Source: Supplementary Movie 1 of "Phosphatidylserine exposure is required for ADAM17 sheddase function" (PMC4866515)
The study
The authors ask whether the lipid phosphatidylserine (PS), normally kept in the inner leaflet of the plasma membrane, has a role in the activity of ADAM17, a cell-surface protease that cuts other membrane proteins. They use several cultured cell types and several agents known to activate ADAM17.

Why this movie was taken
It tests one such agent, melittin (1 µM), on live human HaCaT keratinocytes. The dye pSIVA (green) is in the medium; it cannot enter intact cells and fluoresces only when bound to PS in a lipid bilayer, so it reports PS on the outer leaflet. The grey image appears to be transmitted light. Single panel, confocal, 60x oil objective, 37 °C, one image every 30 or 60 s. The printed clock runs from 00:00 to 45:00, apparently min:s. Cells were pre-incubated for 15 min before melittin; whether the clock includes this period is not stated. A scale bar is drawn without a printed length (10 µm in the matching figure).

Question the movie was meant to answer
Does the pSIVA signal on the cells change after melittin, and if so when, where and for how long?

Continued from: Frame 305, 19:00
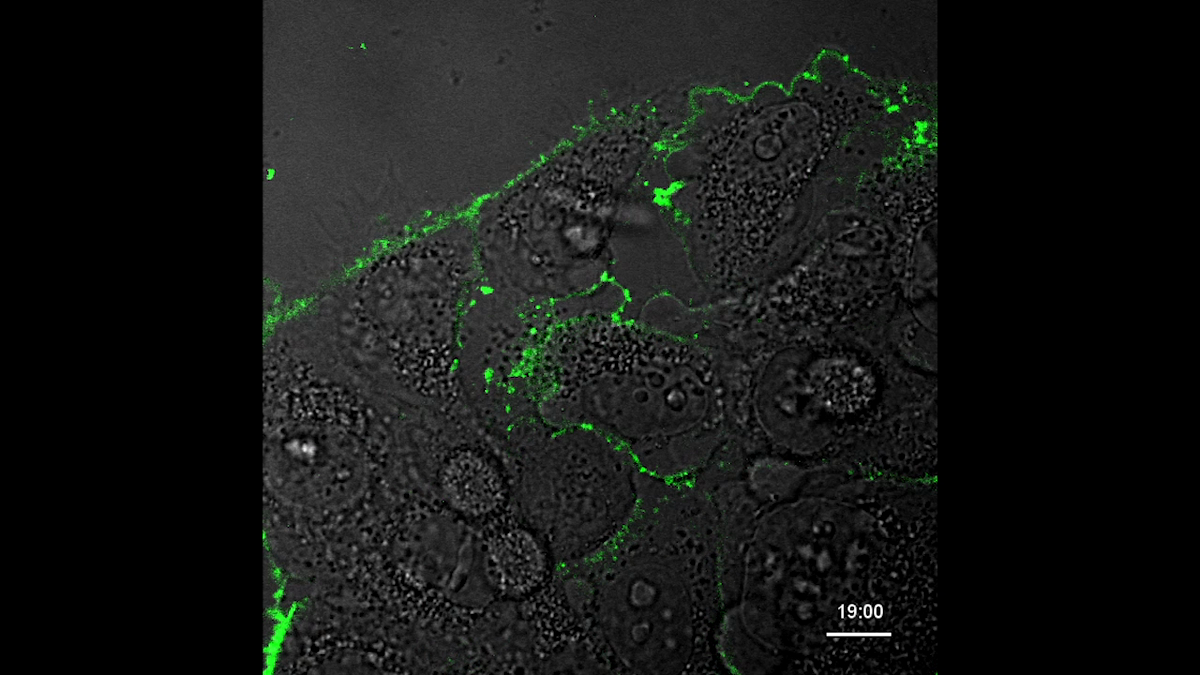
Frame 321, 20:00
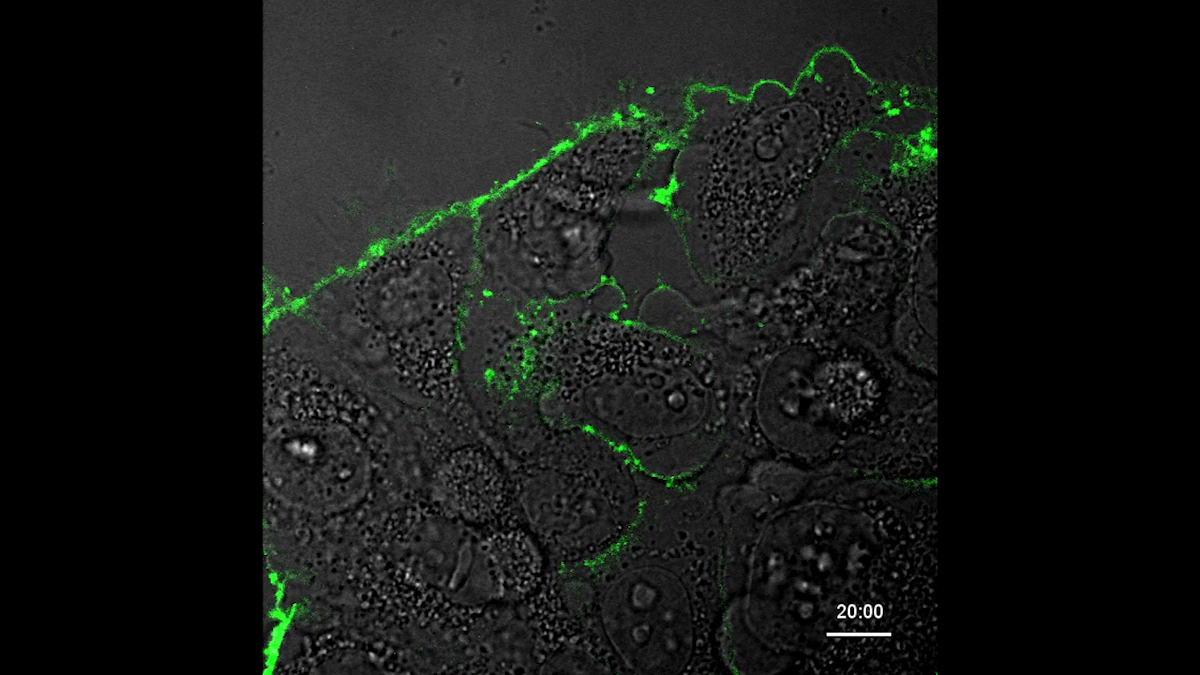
The keratinocytes keep adding exposed PS at the free edge while their surface bulges further. By 19:30 pSIVA has thickened along the margin of the cell left of the gap, and by 20:00 it forms an almost unbroken bright line, with the contact below it also more continuous. A steepening edge, from swelling or slight retraction, could concentrate the signal as well as new scrambling.

Blebbing is now better supported: the scallops on the upper margin round into smooth domes lined by pSIVA and stand about 1 µm farther out than at 18:30, the dome at the gap enlarges, and new smooth bulges appear on both cells facing it. Calcium entry or osmotic swelling through melittin-disturbed membrane would fit, with cytoplasmic pressure lifting membrane from the cortex; in other cells ANO6 both scrambles lipid and passes a nonselective current that promotes swelling and blebbing (PMC6562394).

The mesh on the central cell thins into scattered puncta, by dispersal, retrieval or movement out of the section. Nuclei, vesicles and the domes' interiors carry no bound pSIVA.

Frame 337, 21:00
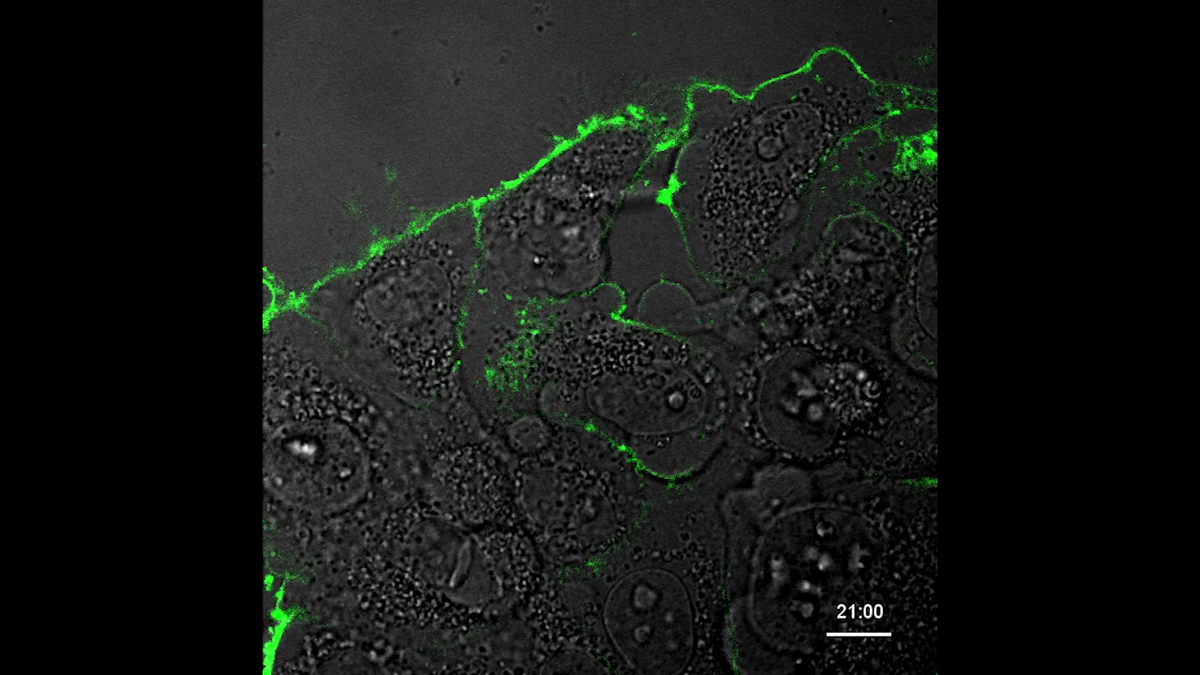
The keratinocytes continue to expose PS while reshaping their surface in both directions, with some blebs growing and one collapsing; summed pSIVA signal levels off at its first maximum, about 5.5 min after presumed melittin addition. On the upper margin, the middle of the three domes flattens by 20:30 and is a nearly straight pSIVA-lined edge by 21:00, while the dome beside it persists. In other cells, blebs retract when actin and myosin rebuild the cortex beneath them; this one could be doing the same, or merging with its neighbour as the edge is pulled taut. Its membrane stays marked as it flattens, so PS exposure does not depend on the bulge. Elsewhere, a pSIVA-rimmed dome rounds up at the far end of the margin, and an unmarked rounded body appears below the central cell, perhaps a bleb or vacuole.

Exposure also extends along the gap-facing side of the cell left of the gap, as a thin line. The contact between the lower cells fades, by retrieval or because their changing shape carries it out of the section. The granule-packed bodies below the central cell lose their sharp rims, and granules elsewhere hardly shift between images. That slowing of internal movement shows the response already reaches deep into the cell, so a lack of dye inside should not be read as proof of health.

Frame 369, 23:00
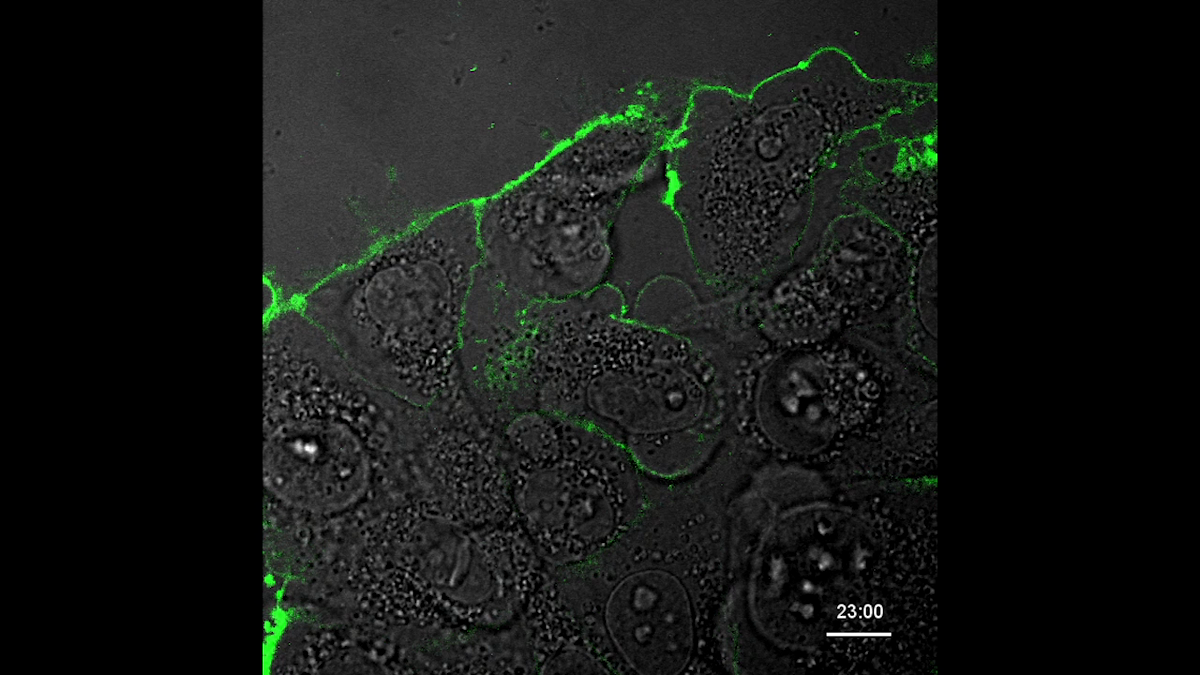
The keratinocytes now sustain PS exposure rather than spreading it much further, about 8 min after the presumed melittin addition: pSIVA still follows nearly the whole visible free edge and most of the same borders. Meanwhile movement inside the cells almost stops. Granules that changed places within 30 s before melittin now hold the same positions from image to image, and the granule-packed bodies of 18:00 have mostly flattened out. High calcium, loss of ATP or a failing membrane could each halt transport; the movie cannot tell which, or whether the cells could recover.

The marked membrane becomes smoother. Spiky puncta along the cell left of the gap merge into an even line by 23:00, and beads beneath the central cell become a thin continuous contour. Swelling that pulls folds and microvilli taut could do this. PS-positive particles pass through the medium, including a large clump at 22:30 that is gone by 23:00; they may be vesicles or fragments shed by treated cells, but no release is visible.

Surface bulging continues: the dome at the gap enlarges, and the ruffled bulge on the lower right cell rounds off. A faint pSIVA arc now encloses the rounded body below the central cell, so it is more likely a vacuole-like structure within the lower neighbour than a free bleb.

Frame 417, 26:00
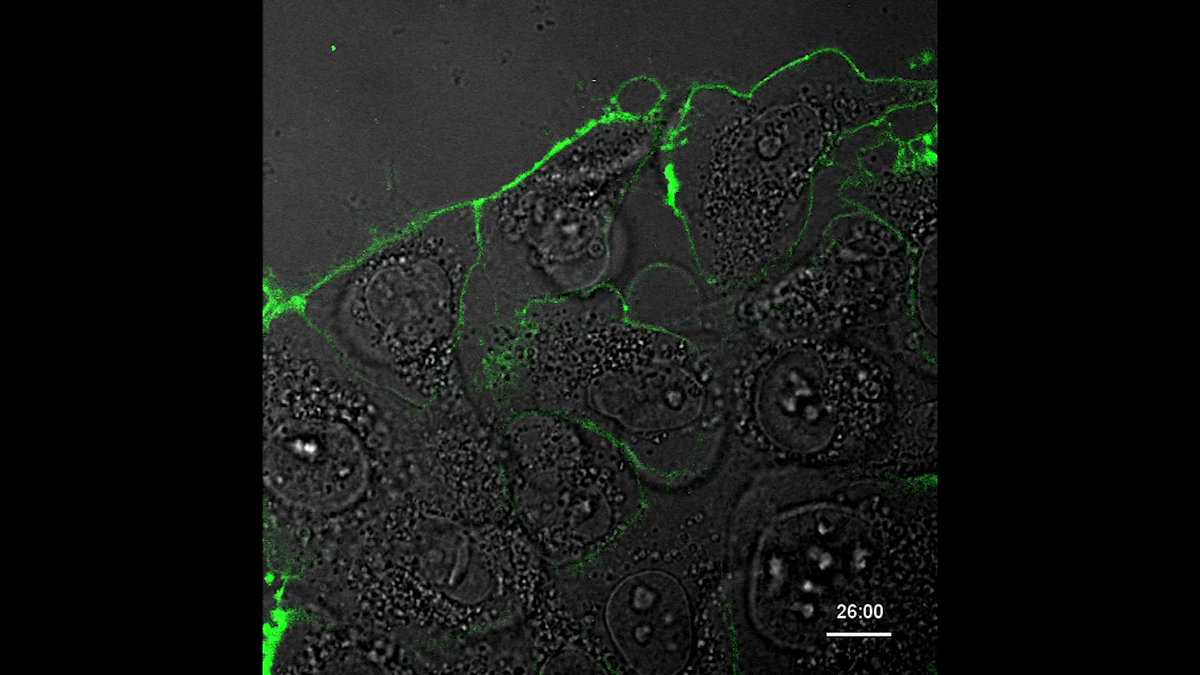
The keratinocytes keep PS exposed for about 11 min after presumed melittin addition, and the marked membrane is now feeding new blebs. At the tip of the cell left of the gap, a cluster of pSIVA puncta becomes a small, grainy ring by 23:30. It then widens over the next 2.5 min into a smooth sphere with a thin, dye-free interior. Blebs typically form when pressure pushes membrane off the cortex; here, PS-exposing folds probably unfold to supply the growing surface. The rim's thinning fits that unfolding or dilution of PS by added membrane.

The dome at the gap expands slowly, and the dense pSIVA mass at the sheet's far side opens into loops around rounded spaces. The lower right cell's ruffled bulge gives way, late, to a smoother outline, by retraction or focus.

The contour beneath the central cell dims while its lower neighbour's outline becomes more complete, so local loss does not establish general PS retrieval. Cell interiors still exclude the dye.

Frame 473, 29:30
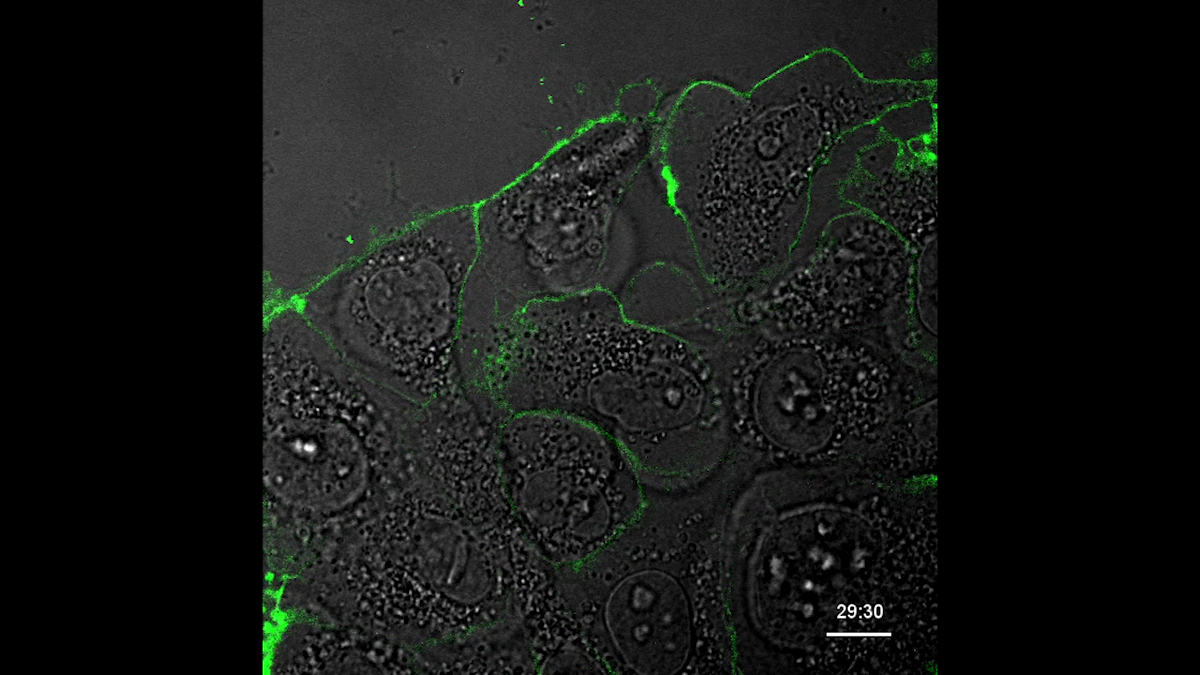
The keratinocytes hold PS on the surface about 14.5 min after presumed melittin addition, while swelling or pressure gradually smooths the marked membrane. The clearest case is the cell right of the gap: at 26:00 its upper corner is angular and its gap-facing flank carries pSIVA-positive tufts, but from about 27:00 the corner bows outward, and by 29:30 it is one rounded edge with a soft pSIVA band. The tufts were probably folds or short projections that unfolded or were drawn into the bulging surface, although the dense clump just below resists this change.

Bleb growth has slowed. The small sphere at the neighbouring cell's tip stops widening, then shrinks slightly and dims, perhaps as its cortex rebuilds or its widest section leaves focus; the gap dome barely changes. The lower neighbour's outline stays marked while other lines thin, so general PS retrieval is still not shown. Bright particles drift past in the medium, and cell interiors remain dye-free.

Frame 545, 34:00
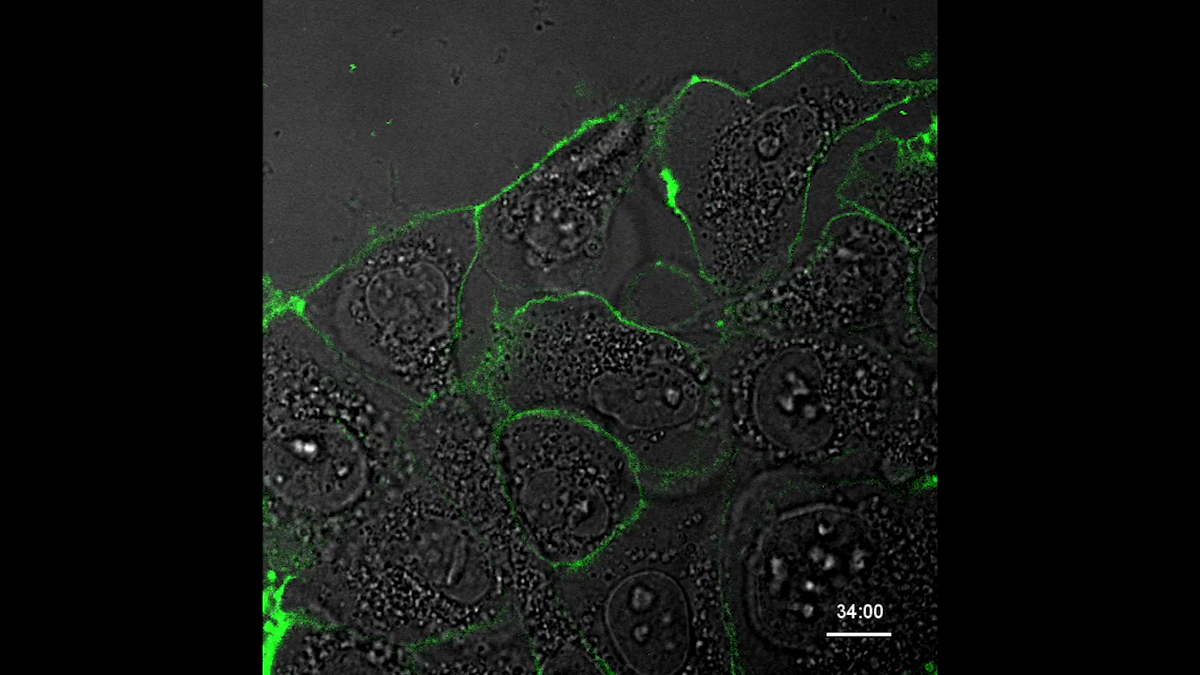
The keratinocytes keep PS exposed about 19 min after presumed melittin addition, but their surface is shifting from bleb growth to bleb loss. The small sphere at the tip of the cell left of the gap fades and flattens over about 1.5 min, and by 31:30 only scattered pSIVA puncta remain there. Cortex rebuilding could pull a bleb in like this; rupture, detachment or movement out of focus is also possible. Because granules in these cells now stay almost motionless, active repair should not be assumed. Loops at the sheet's far side also open or disappear, while the gap dome persists, so bleb loss is not universal.

The central cell's upper border relaxes from a sharp step into a smooth curve, probably as tension evens out. A PS-positive point appears by 31:00 on the neighbouring cell's rounded corner and stays, suggesting an attached particle or gathered membrane.

The lower neighbour's outline roughly doubles in signal, the central cell's mesh brightens again, and faint borders emerge among the lower cells, so PS is not being generally retrieved, even as the upper free margin dims slightly. In one cell at the sheet's far lower side, a few pSIVA puncta also begin to appear beside the nucleus among its vesicles, from about 32:30. They could lie on surface membrane above the nucleus, or be a first sign of dye reaching internal membrane there; other interiors remain unmarked.

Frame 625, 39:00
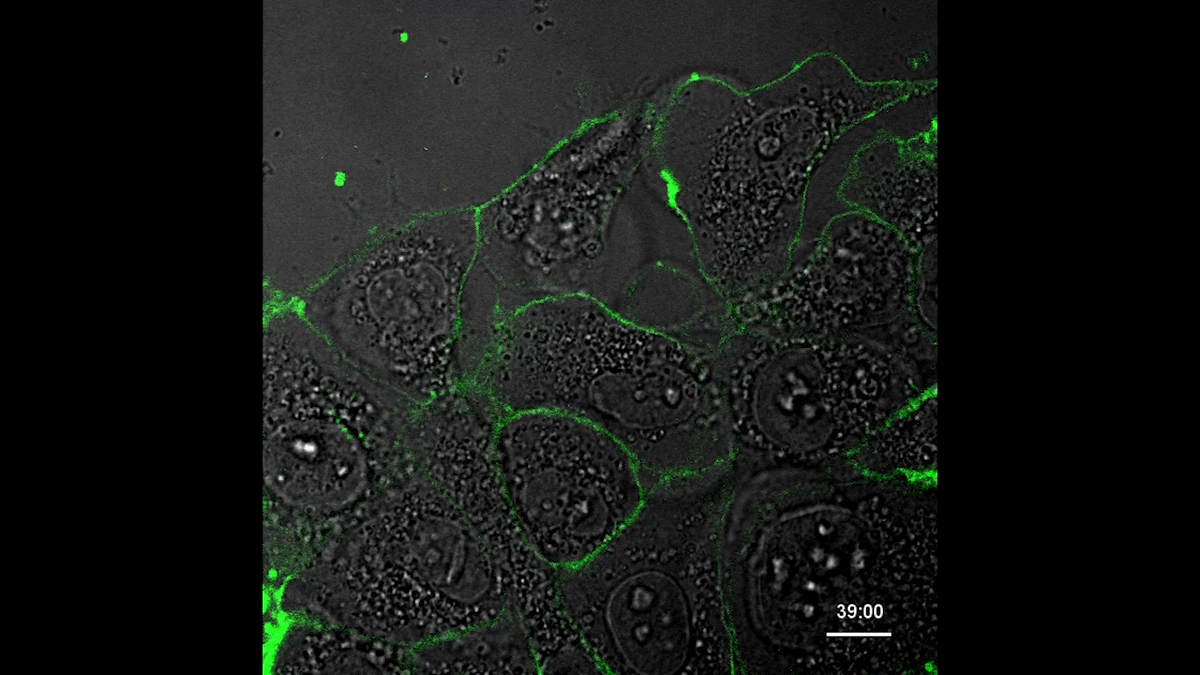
The keratinocytes still hold PS on the surface about 24 min after presumed melittin addition, and the main change is a cell tip pushing between the central cell's right-hand neighbour and the large cell below it. A smooth, rounded body appears there by 34:30 and gains a faint pSIVA arc by 35:30. By 36:30 granular cytoplasm occupies the space, and by 39:00 two strong pSIVA lines enclose a granule-filled wedge. A bleb-like front filled by flowing cytoplasm would fit, driven by pressure or by contraction elsewhere in that cell. Nearby nuclei stay equally sharp, so focus alone is unlikely to explain it, though the tip could be sliding over or under its neighbours. Its signal is probably PS-exposing membrane carried in, rather than new scrambling.

Elsewhere shapes barely change and granules stay in place. The upper free margin dims by about a third and the leftmost edge by about a fifth, while the lower neighbour's outline still gains, so total PS signal holds. Particles outside the sheet begin to sharpen, so slow focus drift may shift signal between structures.

In the far lower cell, the pSIVA puncta beside the nucleus multiply along its rim and among adjoining vesicles. This fits dye reaching internal membranes through a leaking surface in that cell, although exposed PS on folds lying over the nucleus is possible. Other nuclei and vesicles stay unmarked.

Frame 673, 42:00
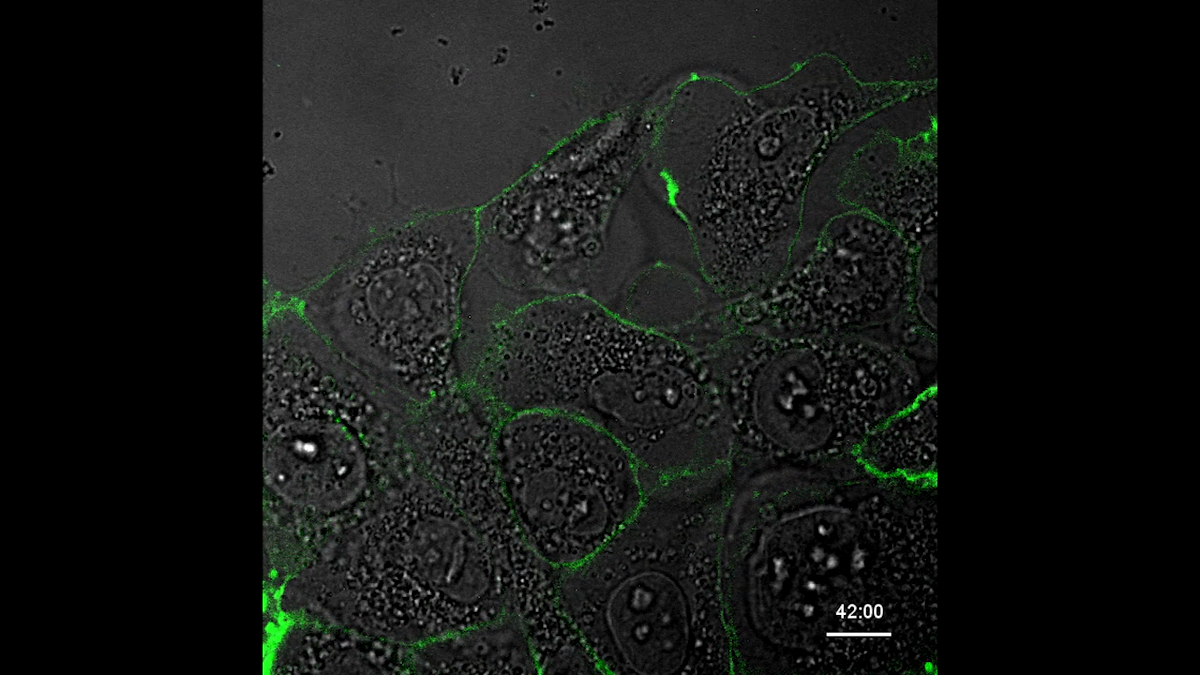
The keratinocytes still expose PS about 27 min after presumed melittin addition, but the signal is easing while cell shape settles. Summed pSIVA falls by about a quarter in these 3 min: it thins along the whole leftmost free edge, the central cell's upper border and the puncta at its left end, and the gap dome's lower rim fades although the dome keeps its size. Particles lying outside the sheet sharpen steadily over the same minutes, so the focal plane is drifting, and this could account for much of the loss even though nuclei and granules look about equally sharp. Flippases may also be slowly returning PS inward, and bleaching or dye loss would look similar; the densest clumps are displayed near their maximum and can hide modest dimming.

The wedge-shaped cell tip has stopped advancing: by about 40:30 its faint, pointed end becomes a blunt front with a continuous, strong pSIVA rim, then holds. Pressure and cortical tension may have come into balance there, rounding the tip and steepening its membrane. No bleb forms or collapses, and granules remain almost motionless. The puncta beside the nucleus persist in the far lower cell, while other interiors carry no bound pSIVA; for them, entry of the probe is not seen, but smaller leaks would be invisible.

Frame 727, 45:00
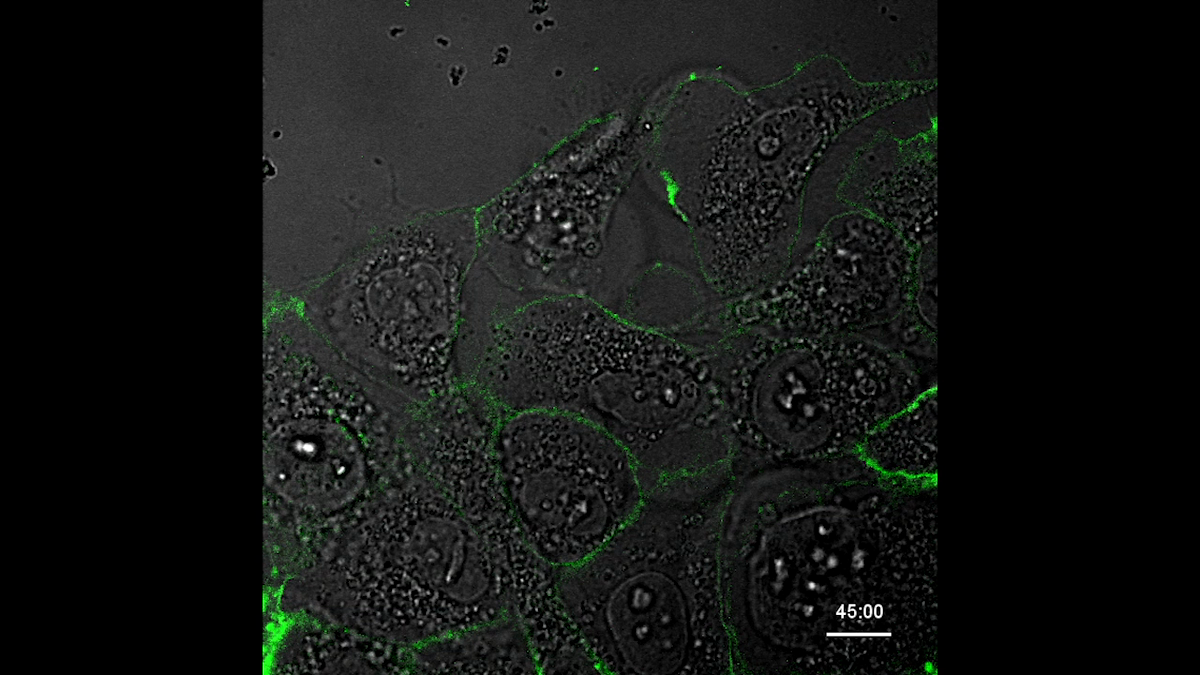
The keratinocytes end the recording still exposing PS, about 30 min after presumed melittin addition, though the signal keeps easing: summed pSIVA is now only about half to two-thirds of its level at 39:00. It thins along the free margin, the upper-right contacts and the gap dome's rim, while the strongly marked wedge tip hardly changes. Particles and fine projections outside the margin come steadily into focus over these minutes, so focus drift is a leading explanation, with bleaching or flippases returning PS also possible. In the companion ionomycin recording with the same schedule, pSIVA does not fall before 45:00, so progressive bleaching is not inevitable. The cells' shapes barely change, and granules stay locked in place.

Over the whole movie, PS exposure appears abruptly between 16:00 and 16:30, spreads along contacts and free edges within about 4 min, then persists with uneven decline. Organelles rearrange within the first two minutes and almost stop moving by about 22:00. Most nuclei and vesicles carry no bound pSIVA, but one far lower cell gains puncta around its nucleus, and the arrested interiors mean that survival cannot be assumed. PS is on the outer leaflet, where ADAM17's extracellular part could meet it, but protease activity itself is not shown here.

